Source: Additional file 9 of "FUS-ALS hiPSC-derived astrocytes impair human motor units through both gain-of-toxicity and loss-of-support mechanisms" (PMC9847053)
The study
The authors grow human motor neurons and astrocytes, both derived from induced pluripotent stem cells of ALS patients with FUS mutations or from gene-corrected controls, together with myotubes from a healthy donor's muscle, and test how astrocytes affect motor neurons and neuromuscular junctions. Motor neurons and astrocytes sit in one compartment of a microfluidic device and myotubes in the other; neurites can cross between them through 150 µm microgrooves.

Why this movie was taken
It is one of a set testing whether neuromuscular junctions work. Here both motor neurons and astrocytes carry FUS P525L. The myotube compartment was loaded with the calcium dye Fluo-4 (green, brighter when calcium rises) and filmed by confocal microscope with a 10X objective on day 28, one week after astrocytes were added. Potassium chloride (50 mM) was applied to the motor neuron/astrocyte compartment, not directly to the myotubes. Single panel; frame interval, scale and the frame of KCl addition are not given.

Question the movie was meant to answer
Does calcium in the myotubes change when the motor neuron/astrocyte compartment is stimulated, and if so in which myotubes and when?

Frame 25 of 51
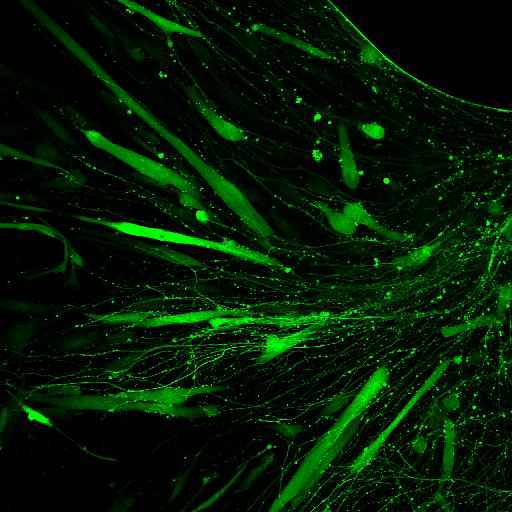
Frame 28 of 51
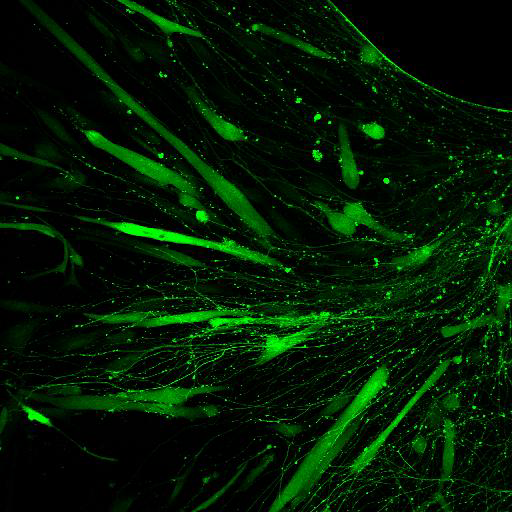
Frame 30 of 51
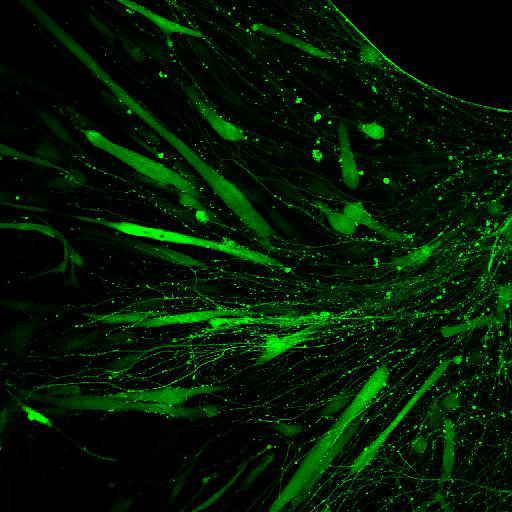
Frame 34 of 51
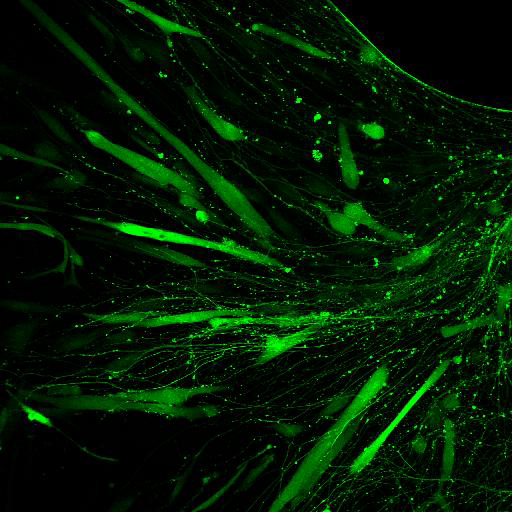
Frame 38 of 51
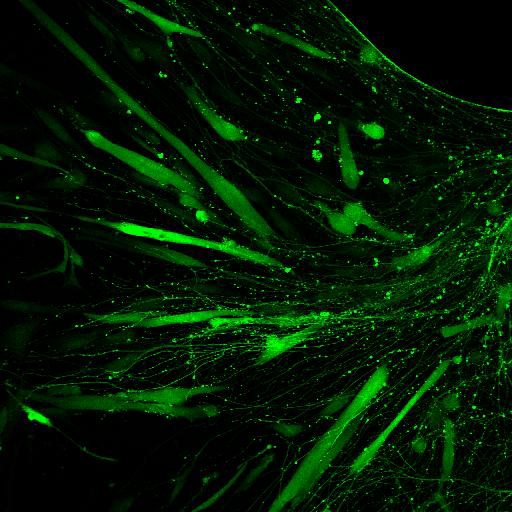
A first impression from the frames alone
The second responder may have fired once before, near frame 26. Frames: by eye this fibre looks clearly brighter in frame 26 than in frame 25, then dims through frames 28 to 33 before the unmistakable jump at frame 34. The broad neighbour does not show the same step. My notes compared frames 25, 28 and 30 and missed frame 26, so they counted one event here. Inference: if real, this fibre fired repeatedly, its pre-frame-34 baseline was the tail of an earlier transient, and repeated firing in one cell points to either an active single input or an intrinsically active fibre. Confidence is moderate because I have no measured trace.

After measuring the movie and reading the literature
No earlier firing: the muscle cell fired once
A cultured muscle cell thought to have fired twice shows only one firing; its slow dimming beforehand was also seen in the muscle cell beside it and in about half of the other cell bodies in view.

The first reader thought that the slender myotube brightened between frames 25 and 26, decayed to frame 33 and fired again at frame 34, suggesting repeated firing from one input or from the fibre itself.

What did not work out first: my tests for why the fibre dims slowly before frame 34 are inconclusive. Fibre edge steepness, debris and global sharpness give no clear focus signal. One mask that I first used as evidence for opposite changes lay beside its fibre; placed correctly, that fibre moves with the slender one.

The refutation of the earlier event does not depend on that cause. The trace is flat from frame 22 to 27 (1.034-1.042); the 25-to-26 step is 0.37% of baseline, against 47% at frame 34. None of eight segments along the fibre shows an event, nor does an even crop by eye. None of 21 segmented bodies rises by more than 1% at that step. A copy of the frame-34 transient scaled to 3% would have stood out at 5.8 SD; the real step is 1.0 SD. The event counter finds refiring where it exists, in one body in each of the three other motor neuron-astrocyte movies opened (1 of 16, 1 of 25, 1 of 22), and 0 of 22 here. 

The dimming from 27 to 33 is real but not private to the fibre. Slender loses 8.3% and broad 8.2%; 10 of 20 other bodies lose more than 3%, 7 barely change, 3 brighten. So the claim that the broad neighbour lacks the change is wrong, while 'the whole field' would be too wide. Both turning points fall when the device-wall line jumps the other way (frames 10-11 and 28-29), which favours a small focus shift or tilt. I put this at 60%, with a slow calcium change shared by a subset of myotubes as the main rival at 30%.

What remains is one firing of one fibre, 24 frames after the neurites brighten, decaying with a constant of 3.6 frames and partly clipped. A single late event cannot tell synaptic drive from the fibre's own activity.

The paper reports peak size and percentage of active myotubes and plots one curve per condition; it does not report two events in this fibre. A related study adds plain medium first as a control, which would help here. In this movie non-firing fibres drift by up to 27% (body 18), so small changes should be compared with a neighbour.

Verdict: observation not confirmed, interpretation not supported.

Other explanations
1) Separate earlier transient at frame 26 in this fibre (reader): below 5%. For: none measured. Against: no step in fibre or segments, injection test.
2) Slow calcium change shared by a subset of myotubes after KCl: about 30%. For: not field-wide (7 of 20), focus measures inconclusive, follows neurite brightening. Against: begins with a fall in the 5 most similar bodies and turns in the same frames (10 and 28-29) as the wall line. It would not be the step claimed by the reader.
3) Lamp/detector change: below 5%; bodies move in different directions and amounts.
4) Bleaching: explains only the late slow decline.
5) The impression arose because frames 25 and 26 were on separate contact sheets: plausible, not tested.

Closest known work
Nearest opened: PMC9847053 (source; same assay, one curve per condition, no count of events per fibre). PMC11222430 (opened, selected passages): Fluo-4 in human myotubes with acetylcholine, with plain medium added first to show that transients do not depend on fluid addition; no motor neurons in that test. PMC4672046 (abstract opening only, not opened): spontaneous and evoked action potentials in stem-cell-derived myotubes, so refiring would be ordinary. PMC13759529 (abstract opening only): FUS-ALS NMJ deficits. Nothing is left as new.

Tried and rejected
Segment search and kymograph (only frame 34 stands out); regression on the broad neighbour; injection test (assumes the earlier event has the frame-34 shape); whole-field detector. Focus tests: global sharpness, fibre edge steepness, wall width, debris: inconclusive or against. Withdrawn: 'opposite waveform in the long upper-left fibre' (mask off fibre) and 'field-wide'. 'Short' fibre remains weakly opposite (body 7, r -0.31, changes below 2%). First broad mask was partly off and was redrawn. The black corner is clipped to 0 and cannot serve as lamp control. The frame 9-11 fall is not general: bodies down by more than 3% in other movies 9 of 16, 0 of 38, 3 of 25, 4 of 22, 0 of 13.

